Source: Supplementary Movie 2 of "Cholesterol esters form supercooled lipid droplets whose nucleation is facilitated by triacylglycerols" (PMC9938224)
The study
The authors ask how cholesteryl esters (CEs), storage lipids that in bulk melt only at about 44 °C, are packaged into lipid droplets, and what part triacylglycerols (TGs, which melt at about 4 °C) and the protein seipin play. They use test-tube emulsions, model membranes, simulations and cultured cells.

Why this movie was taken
It belongs to the first, cell-free part, on the physical state of CE droplets. Cholesteryl oleate was liquefied by heating, mixed with aqueous HKM buffer at 50 °C, vortexed and sonicated into droplets, then cooled. The emulsion was placed in a spectrophotometer cuvette, where droplets rise to the water-air surface, and filmed there in brightfield with a fast camera on an optical microscope. There are no cells, no fluorescent markers and one panel. Playback is three times faster than real time; many frames are repeats. No clock or scale bar is shown, and the temperature during filming is not stated. A companion movie shows TG (triolein) droplets in the same setting.

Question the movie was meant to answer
How do CE droplets look and behave when they reach the water-air interface?

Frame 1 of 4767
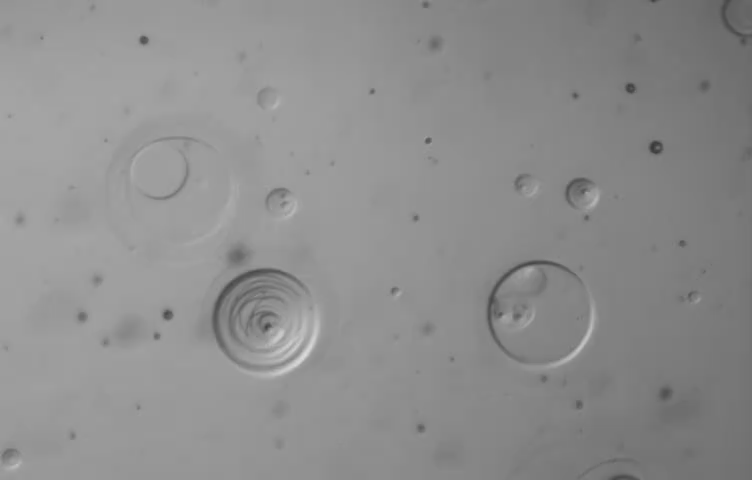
This is a cell-free model of a lipid droplet's core: cholesteryl oleate, a sterol ring system esterified to an oleate chain, dispersed in buffer without added protein. In cells, such neutral lipid sits beneath a phospholipid monolayer, often mixed with TG. TG stays fluid at body temperature, whereas pure CE can supercool, order into liquid-crystalline layers or crystallise. Here buoyancy carries the ester to the water-air surface, where the test is whether droplets spread, fuse and relax like an oil or keep their shape and internal structure like a more ordered material.

At the start, the population is mixed. One large droplet has a round outline but nested, slightly off-centre rings around a dark core. Ester-rich cholesteryl oleate is known to form smectic layers [PMC9607156], but those layers are molecular in thickness, so rings this coarse must be steps or ripples in thickness. Smectic order could hold such steps, yet a flow instability left by spreading liquid could look the same, and brightfield without polarisers cannot identify the phase. A similarly large neighbour is mostly clear, with a few rounded bodies inside or against it, possibly trapped water or smaller droplets. A very faint, wide disc enclosing a smaller circle is probably a flattened lens at the surface. Smooth round rims suggest that tension shaped these bodies while they were fluid; whether they still flow cannot be judged from one frame. Many small, blurred particles lie at other depths, perhaps still rising.

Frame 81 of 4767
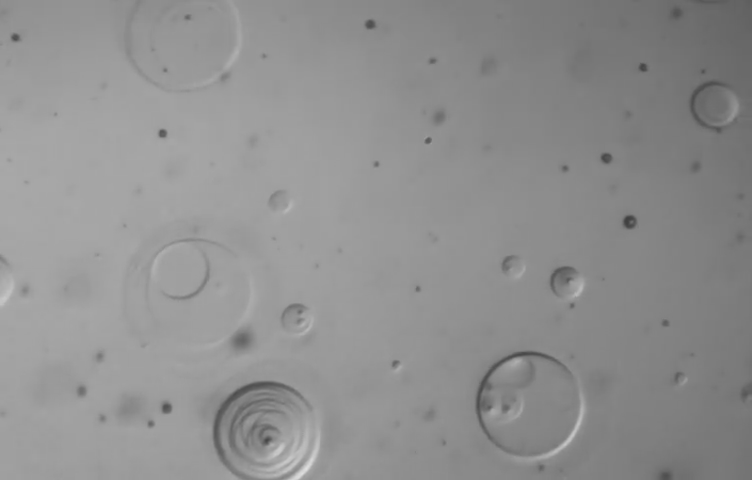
The large cholesteryl oleate droplets are being carried by flow without spreading, fusing or visibly rearranging inside. After the abrupt common jump late in the interval, most likely a shift of the viewed field, is discounted, a slower, uneven drift remains. The ringed droplet and its small speckled neighbour move fastest, while many dark particles lag. This suggests shear between the surface and deeper water, or a local surface current, though depth was not measured.

The ringed droplet keeps its off-centre core and rings without obvious rotation or stirring, making transient mixing patterns less likely and fitting either layered ester or a stable surface relief. The bodies in the clear droplet also travel with it, so they are probably enclosed or attached. That alone does not show the ester is solid, since a viscous liquid would do the same under weak shear. Two further droplets come into fuller view, one faint and broad, the other thick-rimmed, extending the mixture of forms.

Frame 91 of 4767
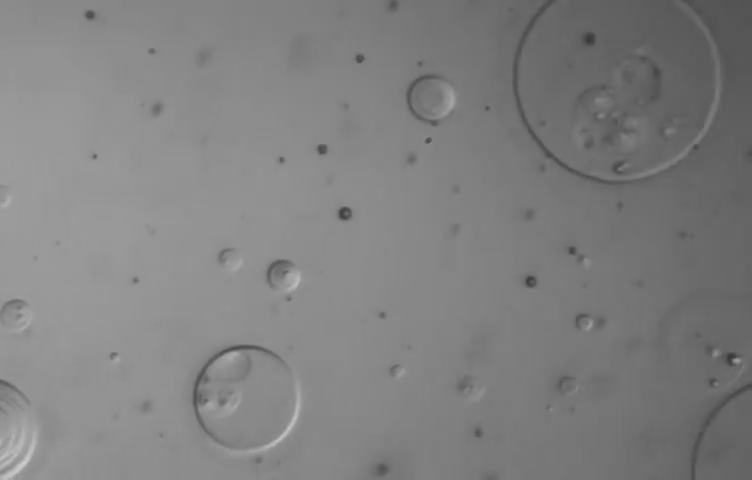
The cholesteryl oleate droplets hold their form over this short interval. Surface droplets and dark particles are displaced by almost the same amount, so the view has moved to a neighbouring part of the interface; this is not a burst of flow. The clear droplet keeps its round rim and the same arrangement of inner bodies, and what remains visible of the ringed droplet is still ringed.

The newly viewed area adds a much larger, smooth-rimmed droplet with clustered rounded bodies, some apparently holding smaller ones. This nesting suggests a multiple emulsion, with buffer and perhaps ester trapped inside one another during vortexing and sonication, although droplets lying against its underside could look similar. The circular outer rim fits a body rounded by interfacial tension while fluid, and argues against a faceted crystal. The bodies stay distinct, but so brief a view cannot show whether viscosity, slow film drainage or molecular order delays coalescence.

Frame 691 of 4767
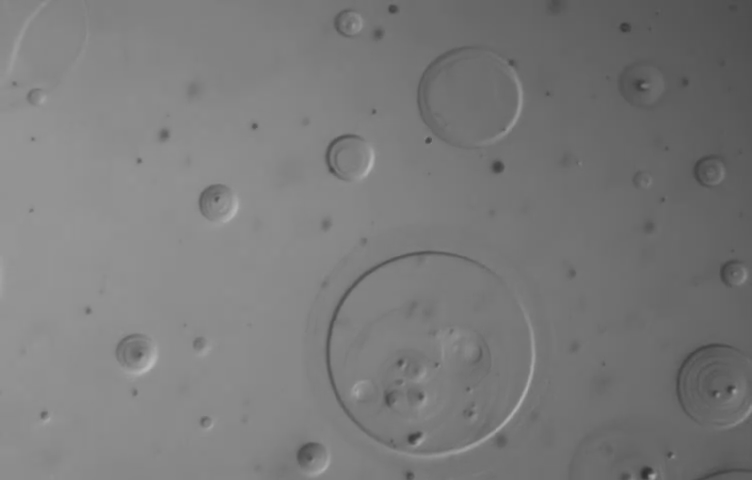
Small cholesteryl oleate droplets now spread and fuse, so this material can flow. Early on, a compact dark droplet in the open area becomes, within one short step, a lens more than twice as wide with a dark spot at its centre. Probably it broke through to the air and flattened until interfacial tensions balanced, since the lens then stops widening. Two other dark particles do the same later, one beyond the thick-rimmed droplet and one beside the largest lens; both look mottled at first and then smooth, so spreading passes through a disordered stage.

Late in the interval, a small droplet that has closed on a larger neighbour fuses with it. Within one short step the two share a single outline, already nearly round, while the smaller one's relief still sits inside as a separate mound. By this frame one round, ringed lens remains, about a quarter wider than the larger partner. The edge therefore rounds before the thickness evens out. The rings in these new lenses suggest terraced thickness, which layered order or an instability of spreading liquid could leave in mobile ester.

The largest droplet keeps its diameter and clustered contents while drift slows. A faint skirt emerges around it, possibly a thin film, though focus could contribute. Fusion is therefore selective or slow, not absent.

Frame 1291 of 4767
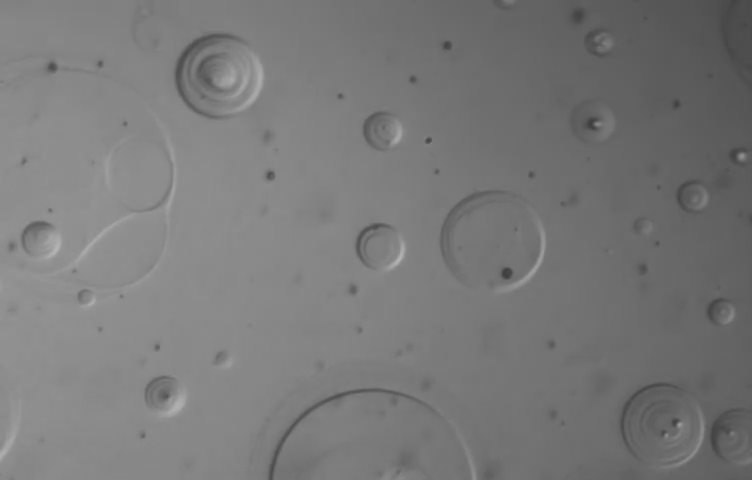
The surface layer is now being sheared, and the cholesteryl oleate droplets turn with it while keeping their internal order. A small ringed droplet moves toward a thick-rimmed neighbour, passes about one droplet width away and separates again, so flow here outweighs any capillary attraction and no film has to drain. As it passes, the neighbour's off-centre inner mark travels clockwise from its side to its top. The paired bodies in the broad ringed droplet beyond the largest one turn about twenty degrees the opposite way, as expected if shear has opposite senses on the two sides. Rotation as a unit does not prove solidity, because a viscous liquid also turns in shear.

Beyond the thick-rimmed droplet lies a second clear lens, a different body from the one seen at the start, which has left the view. A dark particle crosses under its rim and its progress relative to the lens then slows, so it has probably lodged just beneath. A broad compound lens coming into view keeps its curved internal boundary, and a strongly terraced droplet keeps its rings, so neither relaxes to a smooth dome. No fusion is visible, which fits contact-limited coalescence. Near the end, another dark particle bursts into a crinkled, wider lens, so ester is still breaking through to the air.

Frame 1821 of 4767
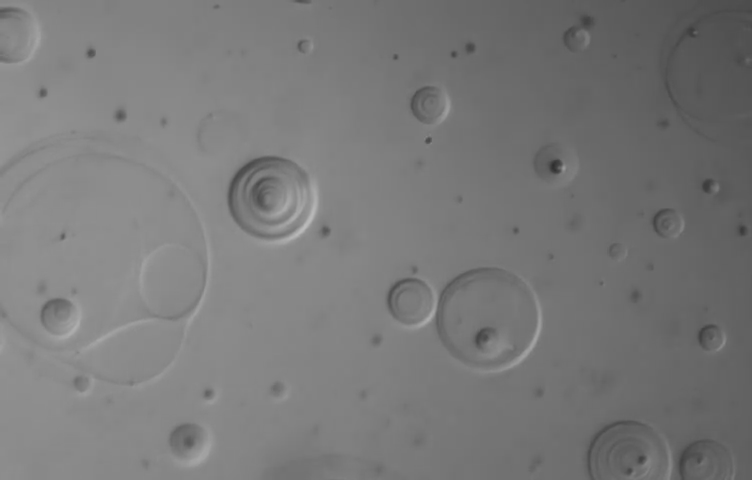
The clear cholesteryl oleate lens now takes up the smaller droplet lodged beneath it, and the added ester does not level out at once. The dark body keeps almost the same place under the lens, then abruptly becomes a bright, crinkled patch, then a dark-cored mound with a short, fading fan. The water film between them probably ruptured, releasing ester into the lens. The mound persists while the outline stays round and similar in diameter, so internal relief relaxes slowly, perhaps through layered order or viscosity.

Just afterwards, the thick-rimmed neighbour closes a gap that had held steady at about a third of the lens's diameter, mostly in two spurts, each following a change in the mound, and stays against the lens without merging. Droplets further out on the lens's other side drift faster the same way as the lens over this period, while the neighbour moves to meet it. A converging surface flow set off by the uptake is therefore likely, and capillary attraction may have helped as the gap narrowed.

Fusion thus seems limited by film rupture, and the terraced droplet keeps its rings, though its core contrast changes, possibly with focus.

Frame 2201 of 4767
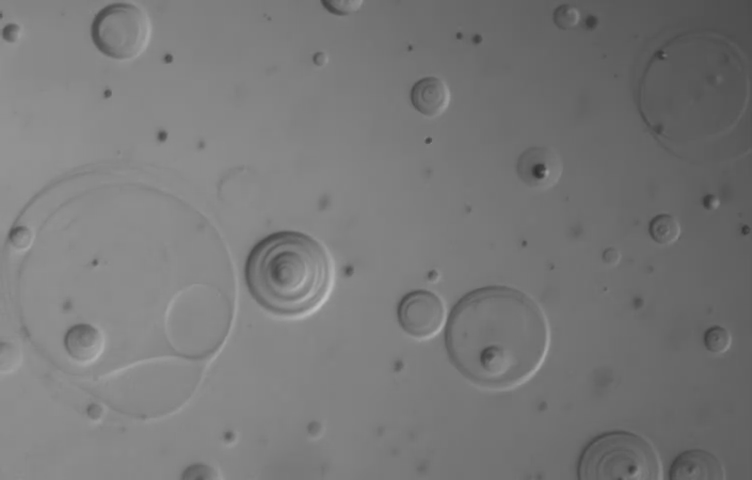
The fused ester in the clear lens is relaxing locally rather than levelling out. The fading fan beside the mound disappears and the irregular patch becomes a small, smooth, round dome, yet it stays near the same side of the lens. The material can therefore flow and round its edge, but something resists full spreading, probably layered order or high viscosity; a trapped droplet would look similar. The thick-rimmed neighbour stays in contact, the pair turning slightly clockwise without merging, so a water film probably still separates them. A dark speck beside that neighbour widens into a small lens, another probable breakthrough.

The terraced cholesteryl oleate droplet moves toward the largest compound lens, and their gap narrows by more than half without visible contact. Most of its motion relative to the lens runs along the lens rim, which fits shear better than capillary attraction alone, although attraction could contribute. Its rings and the lens's internal boundaries persist. A small droplet now visible at the lens's far rim travels with it, probably held on or beneath the edge.

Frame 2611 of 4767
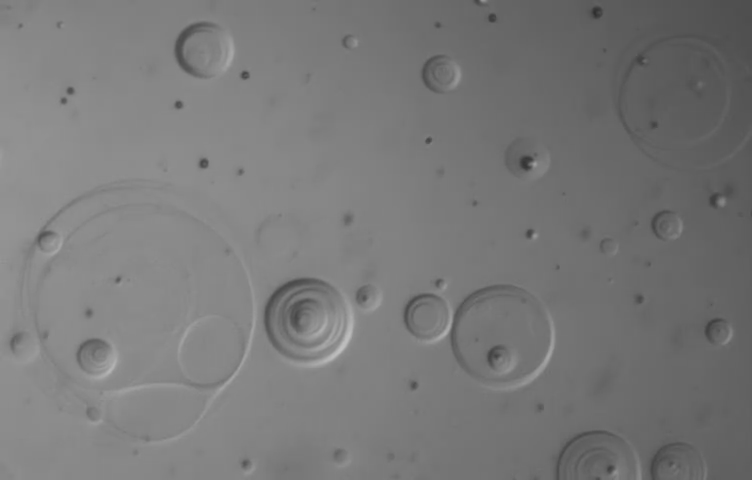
More small cholesteryl oleate droplets have probably broken through to the air. The dark body beside the terraced droplet becomes, early in the interval, a lens about twice as wide with a dark off-centre spot, then stops growing. Two other dark particles, one beyond the upper ringed droplets and one beyond the clear lens, change in the same way. This repeats the earlier breakthroughs and strengthens the case that fresh ester can flow until interfacial tensions balance. The new lens stays close to its terraced neighbour without fusing.

The largest compound lens turns slightly clockwise, carrying its inner bodies and rim droplets roughly as a unit, while the terraced droplet slides along its rim. The narrow gap between them hardly changes, so shear is driving the motion and any capillary attraction is too weak to close it. Faint new lines within the large lens could be thickness steps, but focus may explain them.

The dome in the clear lens persists, and the touching neighbour still does not merge. Local rounding has therefore not led to levelling, consistent with layered order, high viscosity or a trapped droplet.

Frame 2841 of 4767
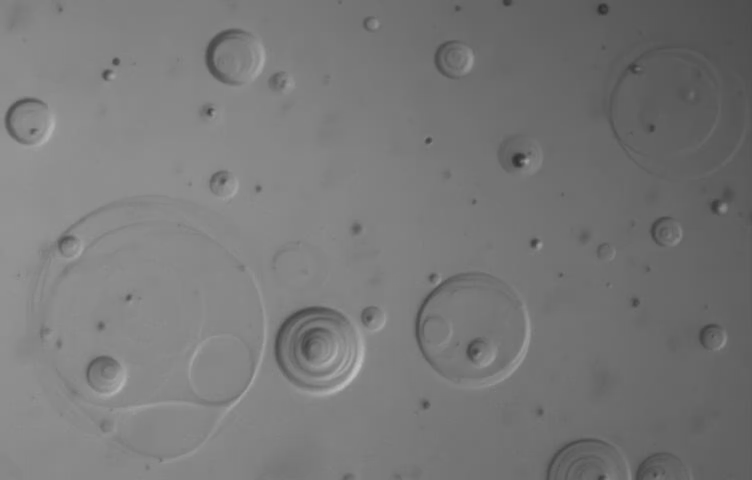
The long contact ends in fusion: the clear cholesteryl oleate lens absorbs its thick-rimmed neighbour. Within one short step the neighbour is gone and the lens is a little over a tenth wider, already round. Its new area is close to the two former areas combined, as expected if flat lenses of similar thickness merged. The film between them was therefore slow to fail rather than permanently stable.

The outer rim rounds quickly, but a faint circle remains where the neighbour joined, close in size to its former inner ring. Probably that terrace survived the merger. Together with the persisting dome, this fits ester that flows sideways readily but changes thickness slowly, as smectic-like layers or a viscous liquid would, though trapped water could also leave a circle.

Several dark particles also break through in this interval. Two of them, one above the largest lens and one beside the thick-rimmed ringed droplet farther up, become crinkled patches and then smoother, wider lenses with a dark spot, so breakthrough seems to pass through a disordered stage before tension smooths the ester. The second bursts just one short step before the fusion, though nothing shows a link. The terraced droplet keeps its rings and its narrow gap.

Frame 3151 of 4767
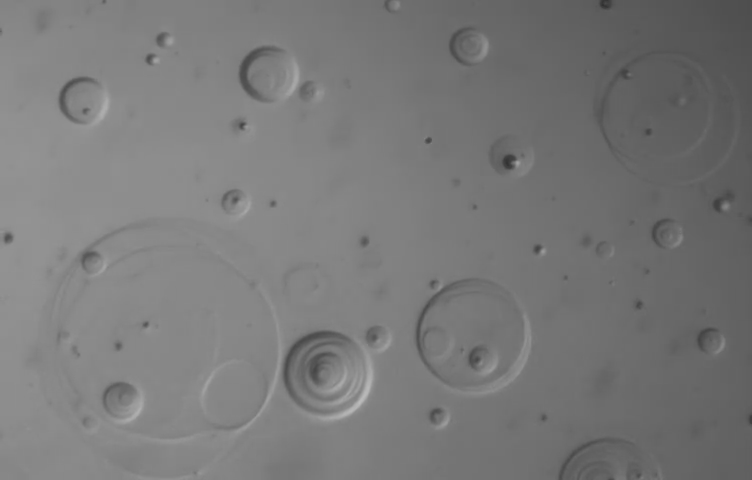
The largest compound lens rearranges abruptly, showing that its internal boundaries are mobile. It holds steady for most of the interval. Then three events follow one another within a few short steps. A dark particle below the clear lens broadens into a lens; next, two ringed lenses at the edge of the view become one; and immediately after that the compound lens's boundary with its lower lobe flattens, passes from bowing into the main body to bulging outward, and keeps rounding afterwards, while the narrow lobe becomes broader and fainter. Probably the lobe opened into the thin surrounding skirt, so ester spread and the balance of pressure and tension reversed; a trapped water compartment giving way could look similar. The order would allow the ringed fusion to have disturbed the compound lens, but timing alone cannot show it.

The merged ringed lens has a visible width that fits the partners' combined area, and separate inner marks survive, supporting quick rounding but slow terrace relaxation. Another dark particle, earlier in the interval, also broadens into a spotted lens, repeating breakthrough.

A small lens also drifts against its thick-rimmed neighbour without fusing. The terraced droplet keeps its rings, and the dome and faint circle persist in the clear lens.

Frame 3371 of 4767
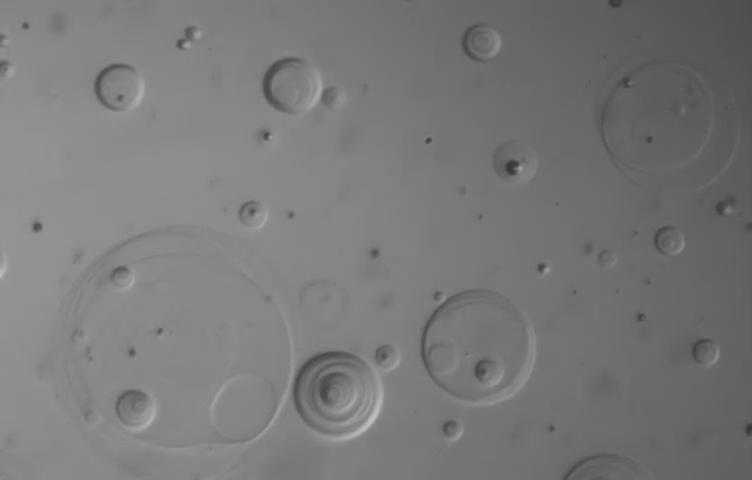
The cholesteryl oleate surface layer has settled into a quieter phase in which contacts form but no fusion is visible. The largest compound lens turns slightly clockwise while the terraced droplet slides along its rim. The last clear gap between them closes early in the interval, after which they stay nearly touching without merging, so a water film or a barrier to thinning probably remains. Two small droplets also come together and stay distinct, consistent with capillary attraction or shear.

One small droplet held at the large lens's upper rim moves inward by about half its width beyond what rotation explains, mostly midway through the interval. It may have come unpinned and slipped under or into the thin lens, which suggests a mobile interior.

The outward-bowed lower boundary persists, so the earlier rearrangement was not a transient fluctuation. The terraces, the dome and the faint circle in the clear lens also remain, supporting slow thickness relaxation within otherwise mobile ester.

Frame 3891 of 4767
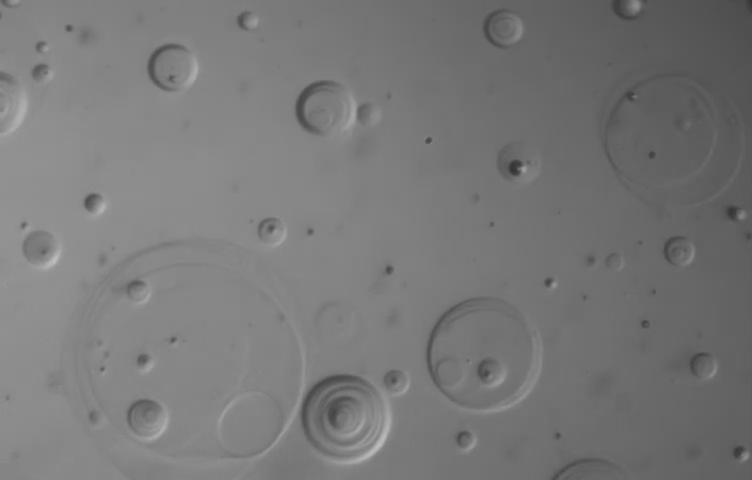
Fusion resumes, and it is again limited by how long the separating film survives. The two small cholesteryl oleate droplets that had stayed distinct after contact become one early in the interval, with a width fitting their combined area. Midway, the small droplet at the clear lens's rim vanishes. Later, a dark-spotted droplet approaches the broad ringed lens, stays close, then disappears. Both were probably absorbed, though the dark-spotted one could have slipped underneath. A larger partner attached to the same ringed lens remains separate, so contact alone does not trigger merging.

Breakthrough continues: several compact dark particles become wider lenses, including one within the largest lens's outline, which may be delivering ester into it from below.

The clear lens's dome persists but shifts modestly toward the centre, beyond what rotation explains, suggesting that the raised ester is mobile even while it resists levelling. The terraced droplet still slides along the largest lens without merging, its rings intact, consistent with slow thickness relaxation.

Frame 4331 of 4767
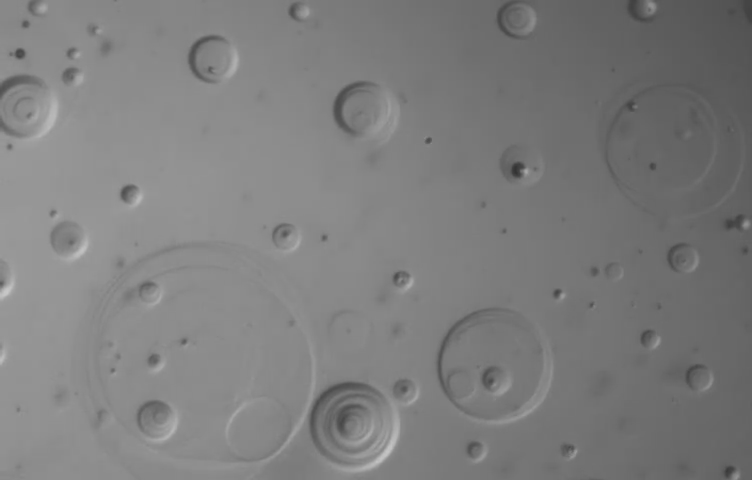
The broad ringed cholesteryl oleate lens finally takes up the partner that had stayed attached to it, and this fusion is slow enough to follow. Midway through the interval the partner is pressed against the rim and its near side flattens. It then becomes a half-moon inside an outline that both now share, and thins step by step to a crescent. Late in the interval one nearly round lens remains, about a tenth wider, close to the width expected from the combined area. The shared outline makes fusion more likely than slipping underneath. The film therefore failed only after a long contact, and this time the joined body took many steps to round, unlike the earlier single-step fusions; a small opening or more resistant ester could explain the difference. The older, thicker part of the lens now sits off-centre, with a pale crescent on the side where the partner joined, so the thickness step has not yet levelled.

Fresh ester also keeps reaching the air: several dark particles become wider lenses, two of them only near the end, and these still look mottled, as expected before smoothing.

The terraced droplet keeps its rings and does not merge with the largest lens. The dome and faint circle also persist in the clear lens, so relief continues to outlast lateral rounding, consistent with layered order or high viscosity.

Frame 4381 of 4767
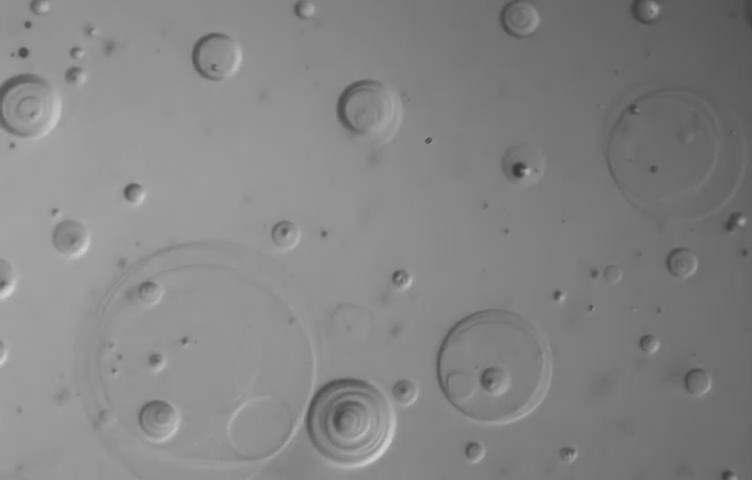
The cholesteryl oleate surface layer mainly drifts here, with no clear new fusion or breakthrough. Upper droplets shift one way, lower ones shift slightly the other, and those on the far side of the clear lens move along a third direction, together suggesting a weak clockwise circulation at the interface. The terraced droplet does not slide onward along the largest lens's rim but edges toward the lens by about a twentieth of its own width. They are still unmerged, so it presses a little closer while the barrier between them holds.

The most informative feature is what fails to relax. The recently merged ringed lens keeps its off-centre thick part and pale crescent, although its outline has rounded. The clear lens also keeps its dome and faint circle in nearly the same arrangement. This modestly supports slow levelling of thickness, through layered order or viscosity, but the interval is too short to separate the two. One of the newest mottled lenses may look smoother, though the change is near the limit of detection.

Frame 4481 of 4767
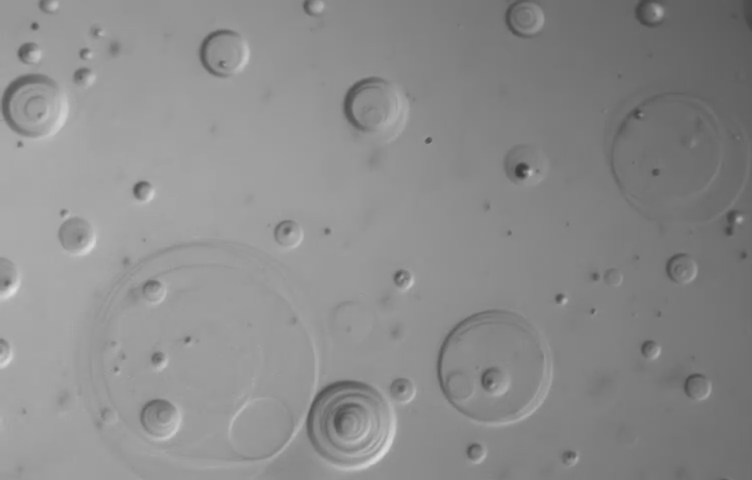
Fresh cholesteryl oleate is still reaching the air. Beside the ringed lens nearest the edge of the view, a compact dark particle becomes a lens roughly twice as wide within one short step early in the interval, then stops growing. This fits the earlier breakthroughs: the water film above the particle probably ruptures, and the ester spreads until interfacial tensions balance. The quick halt suggests that spreading is fast once the film fails, so the waiting time lies in film drainage. The new lens and its neighbours remain separate, and no fusion is visible elsewhere.

The weak clockwise circulation continues, with upper-left droplets moving furthest and those beyond the clear lens sinking slightly along its path. The terraced droplet stays nearly touching the largest lens, unmerged. The off-centre thick part of the recently merged lens, and the dome and faint circle in the clear lens, all persist, so slow levelling of thickness still contrasts with rapid lateral spreading.

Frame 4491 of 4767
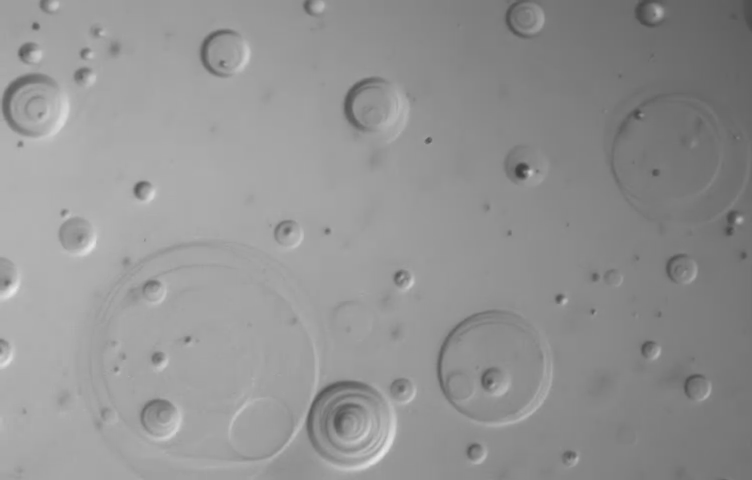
The cholesteryl oleate layer does not visibly change over this very short interval. I see no new breakthrough, fusion or spreading, and the droplets shift by no more than a trace. The broad, faint lens far from the largest one keeps its off-centre inner boundary and enclosed particles, while the dark pair beside its rim stays outside. The terraced droplet remains nearly touching the largest lens, and the dome and faint circle in the clear lens are unchanged.

This pause fits a system that mostly waits between sudden events, probably while water films thin, but it is too brief to test how slowly the terraces level or to separate layered order from viscosity.

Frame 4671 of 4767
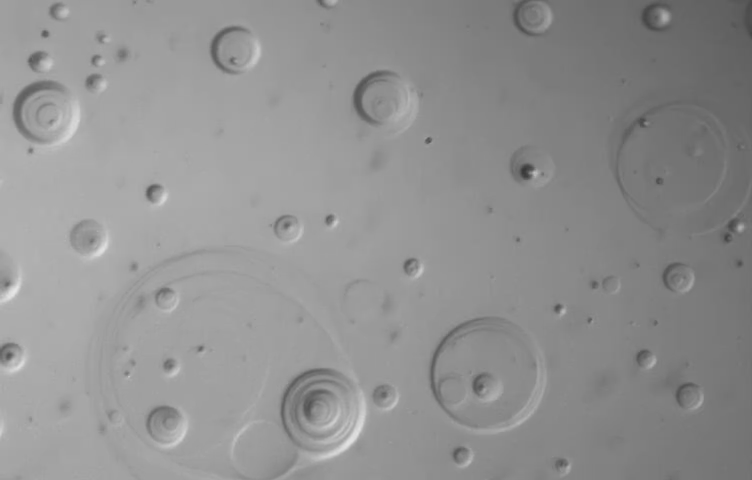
The long standoff ends: the terraced cholesteryl oleate droplet appears to fuse with the largest compound lens. They stay nearly touching until late in the interval. Then, over two or three short steps, most of it in one, the droplet moves inward by nearly half its width relative to the lens, and the lens rim sweeps out to join the droplet's far side. Slipping underneath is unlikely, because the rim now continues around the droplet. The separating film probably ruptured, and tension began shortening the combined outline, which is not yet round.

Neighbours support this: droplets on opposite sides move toward the pair, while several above are pushed upward, as expected if the merged body contracts along its length and expands across it.

The terrace stack nevertheless survives almost intact, with its rings crowded within the shared outline. This strengthens the contrast between fast lateral flow and slow thickness levelling, consistent with smectic-like layers or high viscosity. Early in the interval, a dark particle beside a small ringed droplet widens into a lens, probably another breakthrough. Later, but before the large fusion, a spotted lens near the edge of the view takes up a small droplet held at its rim.

